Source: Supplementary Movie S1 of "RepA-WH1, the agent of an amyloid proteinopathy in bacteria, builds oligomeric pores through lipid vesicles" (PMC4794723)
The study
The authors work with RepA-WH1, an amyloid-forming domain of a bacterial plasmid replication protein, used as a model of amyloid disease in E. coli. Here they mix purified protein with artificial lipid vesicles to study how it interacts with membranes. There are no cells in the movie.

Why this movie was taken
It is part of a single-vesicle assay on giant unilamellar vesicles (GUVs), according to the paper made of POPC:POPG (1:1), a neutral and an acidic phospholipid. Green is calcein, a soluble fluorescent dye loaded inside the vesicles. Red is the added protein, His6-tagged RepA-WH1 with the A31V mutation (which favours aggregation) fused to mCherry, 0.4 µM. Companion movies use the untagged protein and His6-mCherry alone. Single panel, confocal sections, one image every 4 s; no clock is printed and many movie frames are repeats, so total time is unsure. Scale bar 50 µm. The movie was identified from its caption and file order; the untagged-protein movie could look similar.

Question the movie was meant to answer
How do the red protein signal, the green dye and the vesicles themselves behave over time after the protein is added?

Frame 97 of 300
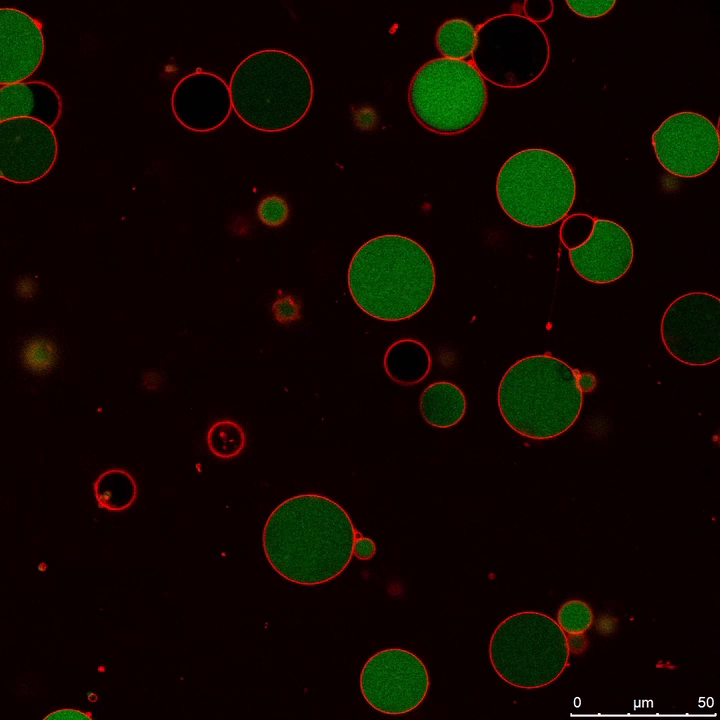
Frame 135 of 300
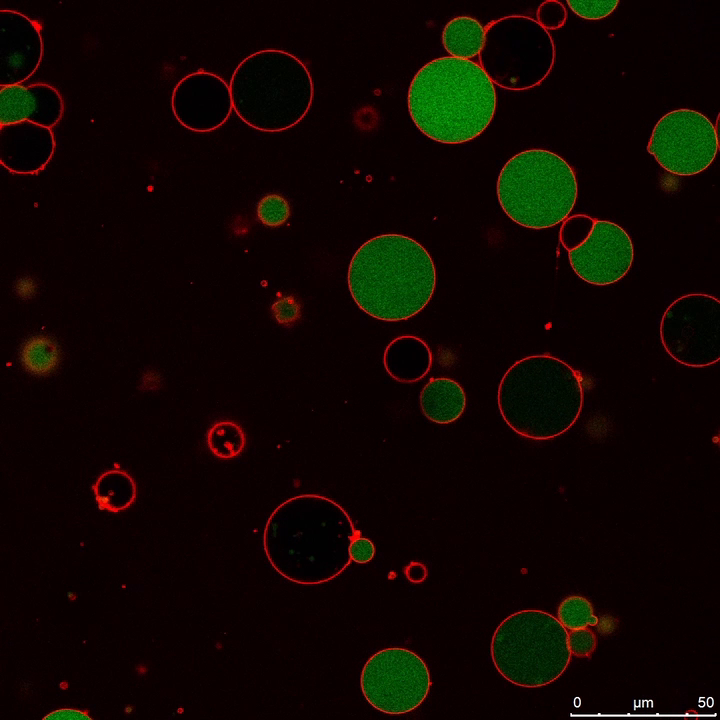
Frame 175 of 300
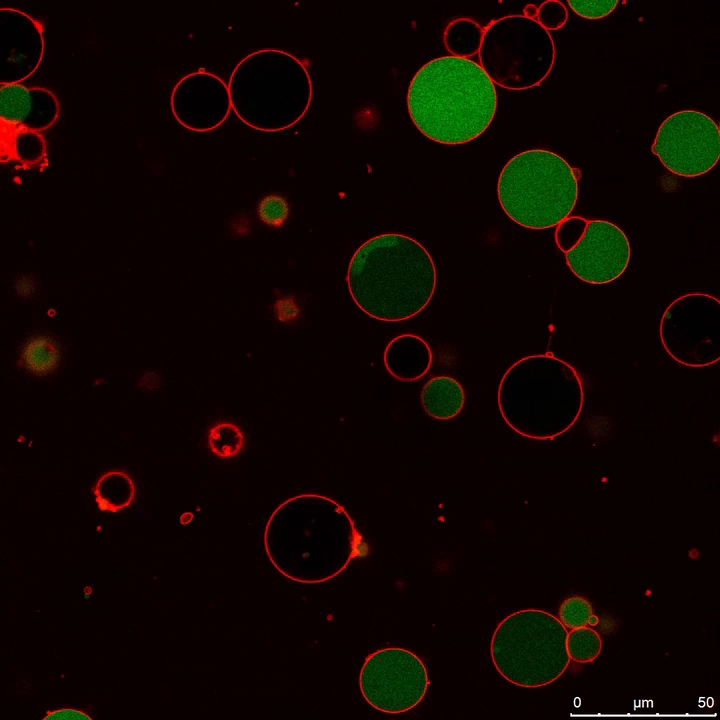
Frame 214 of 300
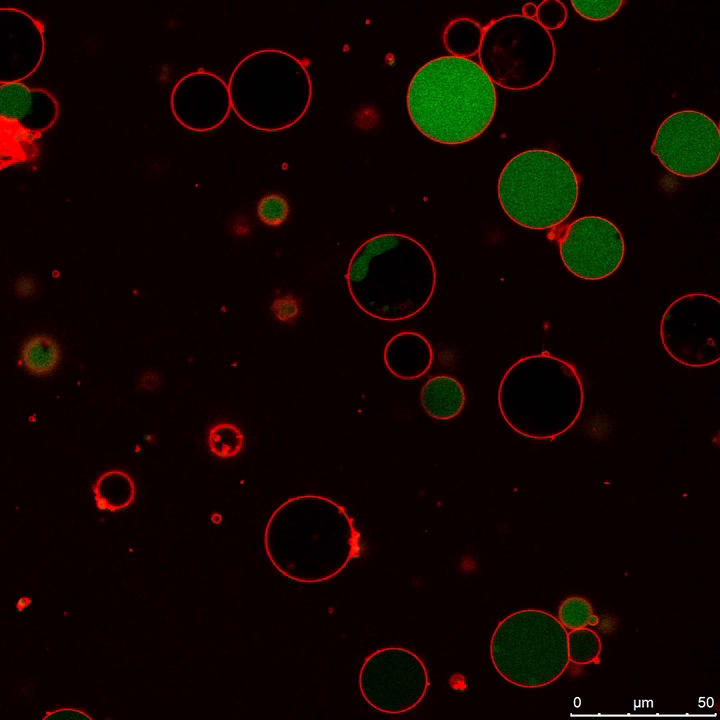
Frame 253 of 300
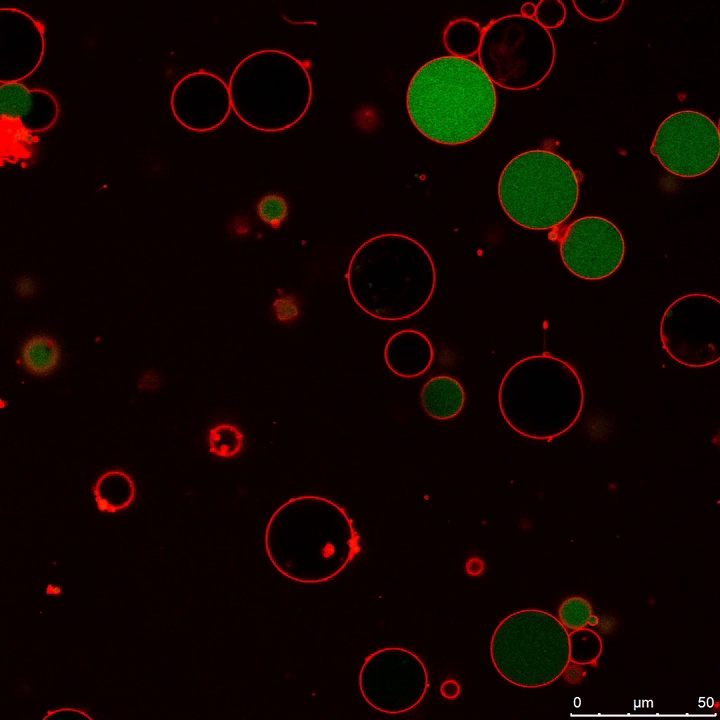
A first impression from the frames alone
Internal mCherry-lined structures appear after draining, with very different delays. The upper vesicle is largely drained by about frame 77, but its inner compartments become clearly outlined only around frame 188 and strengthen to a ring by the end. The small lower-left vesicle shows internal mCherry soon after it empties. Calcein and protein may therefore cross the openings at different rates, or the openings may widen with time. Drained lumens stay darker in mCherry than the bath, which argues against free passage and leaves inward budding of coated wall as a rival, mainly for the new rings.

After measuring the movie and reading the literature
Leaky vesicles also let the protein in
In 6 of 12 vesicles that lost their small green dye, red protein later appeared on structures inside, and in the companion movie all 10 vesicles followed in both colours lost the dye first and then slowly filled with the protein, which fits poorly with the 2–3 nm channels the paper proposes.

What cannot be tested comes first: these movies have no lipid dye, z-stack or inert tracer, and control S3 offered no vesicle that stayed in view and drained. The size of the opening and the route through it are therefore inferred.

The first reader saw internal red structures in vesicles that had lost their green dye. That is right. The upper vesicle contains dark compartments from the first frame, and while it is green their edges carry no protein (red 5, against 71-91 on the outer wall). Calcein is half gone at frame 75. Red foci appear by frames 97-111, the left cluster brightens, and a clear ring stands at the end. Onset is earlier than the reported frame 188, and it is gradual loading rather than a silent delay. In all, 6 of 12 drained vesicles gain inner red, 6-90 frames after their own leak; the other six do not. Nested vesicles were independently visible in three of the six. Against this, the same count gave some red before draining in five vesicles; neighbours or misfitted outlines are likely, but I did not check each.

The reader hesitated because drained lumens stay darker than the bath. In the companion movie with untagged protein, free protein is bright. All 10 vesicles followed in both colours lost calcein first and reached half the outside red 110-420 s later. Of 36 measured, 30 calcein-free vesicles end at 0.61-1.09 of bath (median 0.95), and five of six calcein-retaining ones at 0.05-0.18; the sixth, small and noisy, reads 0.84. Protein equilibrates 14-28 times more slowly than calcein, a rough figure probably too high. Several vesicles remain incompletely filled, so partial resealing is possible. Red-outlined nested vesicles were not clearly seen there.

The best account is that the membrane becomes leaky, calcein leaves, protein follows over minutes and sticks to membrane already inside. Inward folding is unlikely for the upper vesicle but open for the smallest vesicle and for a late mass beside an external aggregate. Widening of openings is untested.

The paper describes calcein efflux and surface aggregates and infers channels 2-3 nm wide. Its Figure 5a contains faint internal red without comment, and its plots show calcein only. A folded fusion of roughly 42 kDa should scarcely pass such a channel, so larger or transient defects deserve attention. Related facts are known: small vesicles inside larger ones report peptide entry, alpha-synuclein oligomers release 70 kDa dextran, Bax openings admit a 104 kDa protein. This is a new case of a known kind.

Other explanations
1. Inward budding or folding of coated wall: about 0.1 for the upper vesicle; 0.4 for the smallest vesicle (225,436), with no visible compartments and a radius falling 17 to 14 px; similar for the late mass in (311,540), which ends joined to the external aggregate. Against it in the upper vesicle: structures start dim (36 against a wall of ~125) and brighten where voids had been.
2. Already coated compartments moving into focus: 0.05 for the upper vesicle (voids in the plane for 60+ frames, uncoated); not excluded for (698,330).
3. Haze, calcein bleed-through or compression: <0.05 for the structures, since bleed-through falls with calcein while red rises; may explain the weak diffuse red in S1 lumens.
4. A free mCherry fragment entering rather than the fusion: about 0.1-0.15 for S2 lumens; not tested. Filling to a median 0.95 of bath would need nearly all red species to be fragment.
5. Openings widening with time, or a large early defect later shrinking: about 0.2 each; not tested (no comparison of constant and changing rates was made).
6. Different crossing rates of calcein and protein (the first reader's idea): supported in S2 (10 of 10), not measurable from S1.

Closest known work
Nearest by readout: PMC11292251 (opened): oligoarginine on mother GUVs loaded with small GUVs and a dye; small vesicles light up when labelled peptide enters. Same readout by design; differs as a short peptide, with entry BEFORE leakage.
Nearest by protein class: PMC3001441 (opened): alpha-synuclein oligomers make POPG vesicles lose dye with unchanged shape, and even 70 kDa dextran escapes, pointing to large defects with integrity partly restored later. Differs: efflux of a tracer from LUVs, not entry of the amyloid protein.
PMC4849160 (opened): Bax/cBid GUVs scored by entry of cytochrome c (12 kDa) and allophycocyanin (104 kDa). Same idea; different protein, endpoint.
PMC5378768 and PMC7329326 (opened at passages): later RepA-WH1 papers repeat the pore claim; passages read do not mention entry. The 2018 chaperone/lipid-vesicle paper they cite was not opened.
Left as new: for RepA-WH1, the order leak first, protein entry later, nested membrane coated next, with a rough two-colour rate ratio.

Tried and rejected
First circle fits with wrong vertical coordinates (not used). An apparent drained, red-filled vesicle in S3 was most likely bath after the vesicle drifted away, so S3 gave no test. Diffuse red in S1 lumens as proof of free entry: rejected, stronger near the rim. S1 lag times as crossing rates: not kept. Vesicle radius did not predict filling rate in S2 (Spearman -0.22, p 0.24). A threshold crossing in the bright upper vesicle (452,148 region, fitted at 452,100) at frame 81 is from before it had settled into place. Early red counts in five vesicles are listed as unresolved, not dismissed.

